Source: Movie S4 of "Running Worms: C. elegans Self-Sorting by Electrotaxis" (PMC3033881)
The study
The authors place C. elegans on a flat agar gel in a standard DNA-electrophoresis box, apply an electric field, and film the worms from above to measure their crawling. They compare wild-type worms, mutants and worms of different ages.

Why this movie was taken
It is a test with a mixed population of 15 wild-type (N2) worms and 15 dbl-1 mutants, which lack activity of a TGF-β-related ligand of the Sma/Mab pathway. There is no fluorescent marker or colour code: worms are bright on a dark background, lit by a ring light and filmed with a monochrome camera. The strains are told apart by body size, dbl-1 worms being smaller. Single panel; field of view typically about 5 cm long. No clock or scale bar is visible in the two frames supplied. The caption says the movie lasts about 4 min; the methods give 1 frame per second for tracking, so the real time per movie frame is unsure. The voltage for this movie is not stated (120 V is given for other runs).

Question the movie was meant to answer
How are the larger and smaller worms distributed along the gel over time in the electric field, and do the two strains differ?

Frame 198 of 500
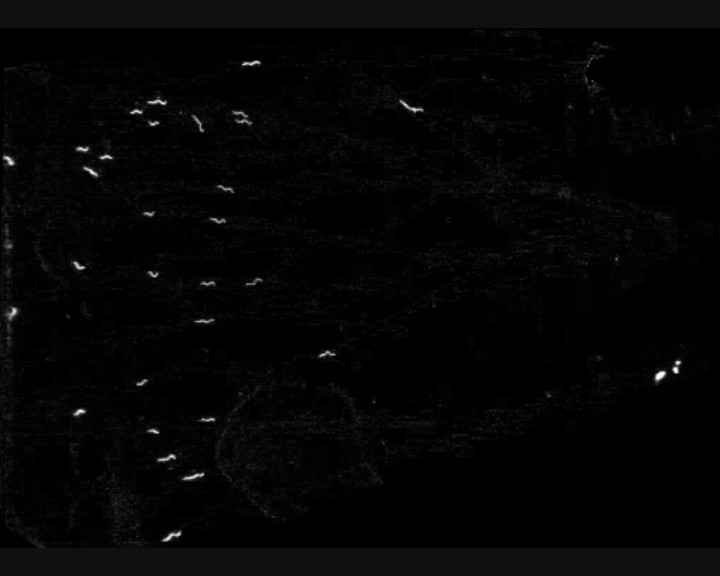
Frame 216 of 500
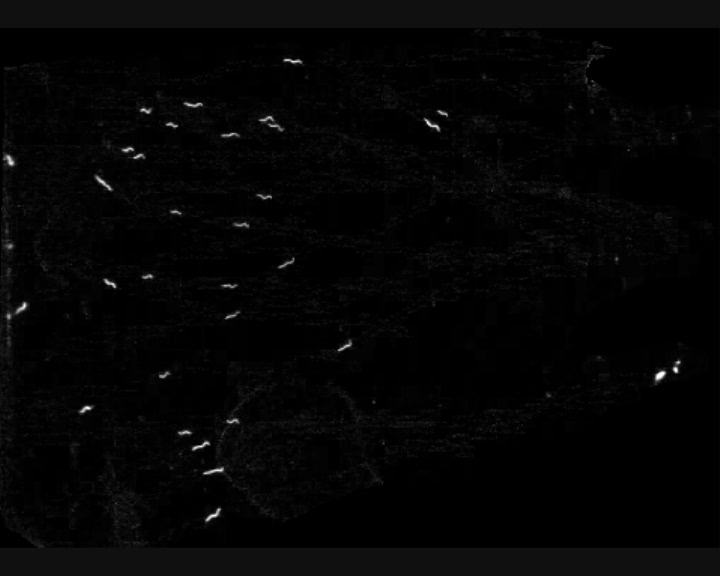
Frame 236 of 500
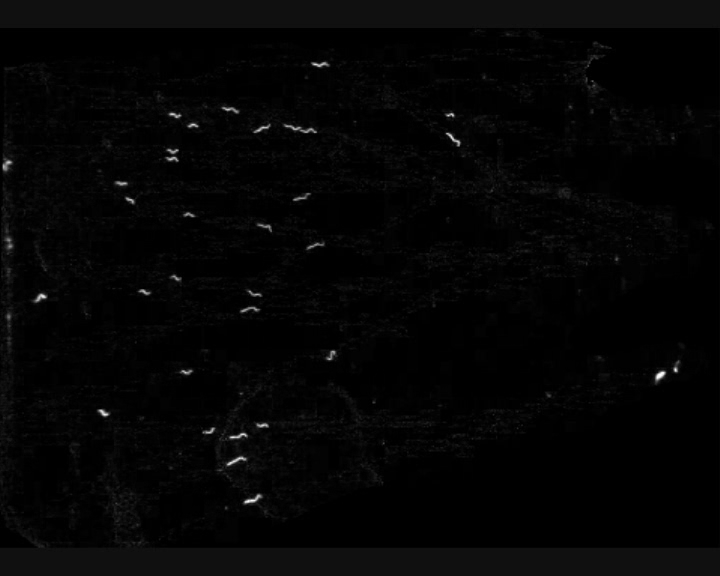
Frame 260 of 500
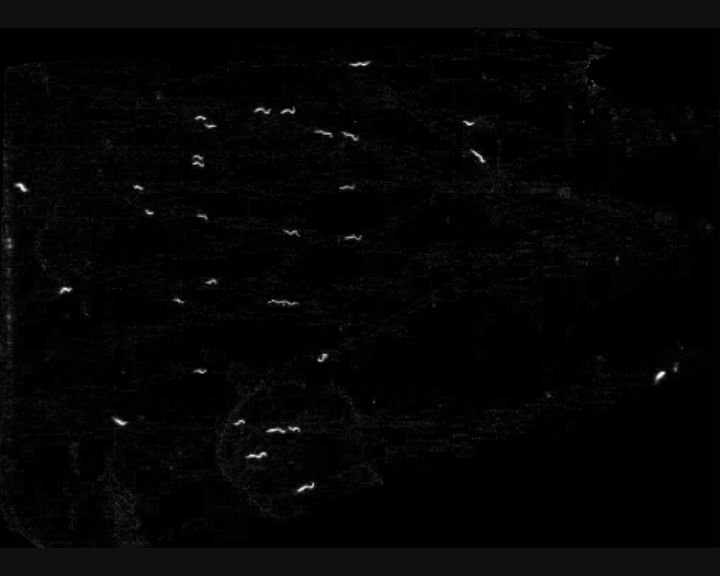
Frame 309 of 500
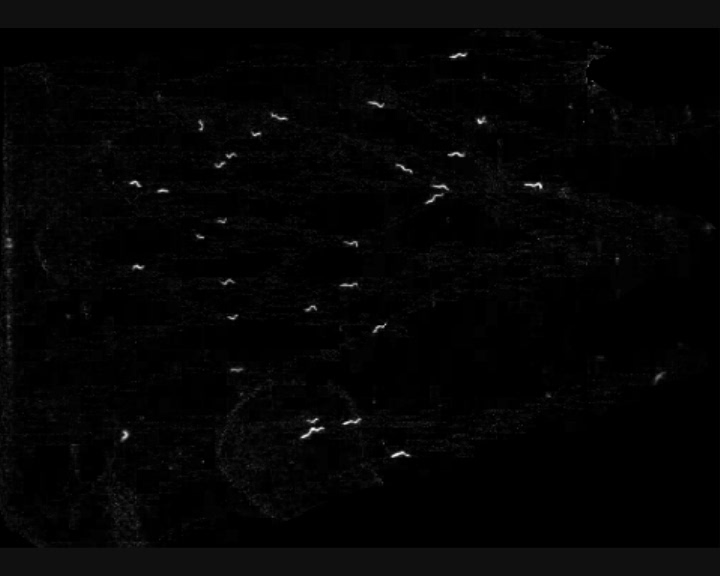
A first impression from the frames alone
Two short worms wind down gradually toward a standstill while mostly staying extended along the gel. Seen in the sheets: the short worm above the ring advances steadily around frames 198-236, more slowly by 294-340, then hardly moves from about 340 to 500. Most of its sampled shapes stay roughly aligned with the shared heading, with no obvious repeated coiling. The isolated short worm far ahead also slows stepwise, with some curls, and nearly stops from about 431. This differs from the coil-and-resume interruptions that dominate the notes. Inference: these may be fading motor drive, quiescence, or drying and friction under a weak worm, not reorientation. The summary's stall fraction may therefore mix two states: turning, and slowing while still oriented. Because the two worms lie far apart, one sticky patch is a poor explanation. The second worm also started about halfway along, so its place among the leaders reflects its head start, not good speed.

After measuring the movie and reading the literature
Two small worms slow nearly to a halt
In a worm race driven by an electric field, two of about 30 worms, both small, lost nearly all forward speed while stretched out along the track instead of curling or turning as most other stalled worms did; why they slowed is unknown.

The tests that would settle the cause, prodding the worms, switching the field off, genotyping them and checking gel moisture, cannot be run on this movie. What follows separates what is seen from what is not tested.

Worms in a steady electric field crawl toward one pole. In this mixed race of wild-type and small dbl-1 worms, most stalls are turns: the worm coils or backs up, then resumes. The first reader noticed two short worms that do something else. Full-rate tracking confirms it, in 2 of about 30 worms in this one movie.

The worm above the ring is followed without a break from frame 116. It advances at about 1.2 px/frame, steps down to 0.7 near frame 230, and almost stops at about 337. It then stays within 10 px for 132 frames; the next longest stay is 79. The upper worm began about halfway along, so its place reflects a head start. It falls from 0.62 to 0.12 px/frame and never fully stops. Its identity before frame 206 is inferred across a merge.

In all 6 late stall windows of the first worm and both of the second there is no coiling and little shape change (0.02-0.07 over five frames). Of the 12 other tracks that stalled, 10 changed shape more (0.11-0.37) and 2 lay between. The split is not clean: three other tracks also stalled uncoiled in some windows, and one of them, much like our two, later resumed. The upper worm's own earlier stall was a turning one. Ours may therefore be long pauses cut off by the end of the movie.

The body wave slows with the worm, so full slipping is not supported. But the first worm's advance per wave also halves, so partial loss of grip stays open, and some wave readings of the second worm are unreliable. Reduced drive to crawl is my best reading, at about even odds; drying or drag is next. Other short worms still moving late argue against uniform drying, not against local dryness, and each stall site was passed by only one other worm. Compression hides very small movements.

A dbl-1 link is untested: strain is known only by size, and long worms lose speed too. Movie S1 shows no such stop but has only 105 frames.

The paper reports slower dbl-1 worms and rare turns, not this; Fig. 4B gives counts and an unexplained asterisk. The nearest opened paper shows posture-holding stops on activating the RIS neuron. What remains new is small: such slowing in two worms during an electrotactic run. Practically, stall counts should separate turning from slowing.

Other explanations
1. Drying, thin water film, drag or partial slip: about 0.3. For: A's advance per wave falls to 4-5 px; the paper says humidity affects speed; drying could act at two distant places. Against: most other short tracks still moved at about 0.4-1.2 px/frame at frames 461-500. Stall sites barely tested: one other worm passed each, track 19 at A's spot (0.92 px/frame, closest 11 px, about 170 frames earlier) and track 63 at B's (1.54 px/frame, closest 17 px, frames 366-401).
2. Injury, age or poor health of two individuals: about 0.15; cannot be separated from low drive here.
3. Tracking, codec or identity artefact: about 0.05. Background copies were pixel-identical in up to 47% of frame pairs near A, so small movements are hidden and the low shape-change values may be somewhat too low. But A has no swap, B's merge precedes its slow phase, and crops show slow posture change.
4. Normal waves slipping fully: not supported, since wave rate also falls; partial slip stays open under 1.
5. Hidden reorientation: not supported for the late stalls.

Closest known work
Nearest: PMC6736843 (opened at passages). Activating the RIS stop neuron freezes the body wave with posture kept. Same: near arrest with posture kept. Different: optogenetic, stop within 1-2 s, no electric field. Left as new: only that such slowing can occur in 2 worms during a sustained electrotactic run, over minutes by the likely frame rate, cause unknown.
PMC2834598 (opened at passages): episodic swimming and quiescence in liquid, and stops on food plates. Different medium, no field.
PMC4801214 (opened at passages): electrotaxis in a fixed field; angles, turning, population speed. Matched passages say nothing of gradual arrest.
PMC3033881 (source, opened): dbl-1 slower, as counts.
PMC5036823 (abstract only): brief shock, paralysis, recovery. PMC10550322 (abstract only): electric stimulus raises speed, the opposite.

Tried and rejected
Hidden coiling or large reversals in the late stall: not found. Identity swap for worm A: not found. Full slipping: not supported, but partial slip not excluded, because A's advance per wave halves. A stop shared by every worm: rejected. A run-down special to short worms: not supported; long worms also slow, and the tracks in each window change. Sharp separation of two stall types: only partly supported; tracks 0, 48 and 60 blur it. Sticky patch: weakly tested. The short class (length <16 px) is a size cut on track fragments and may include some wild-type pieces. Time per frame is uncertain (1 frame/s in Methods, about 4 min in the caption, two-minute rows in Fig. 4B), so speeds stay in px/frame. Searches cover open titles and abstracts only.

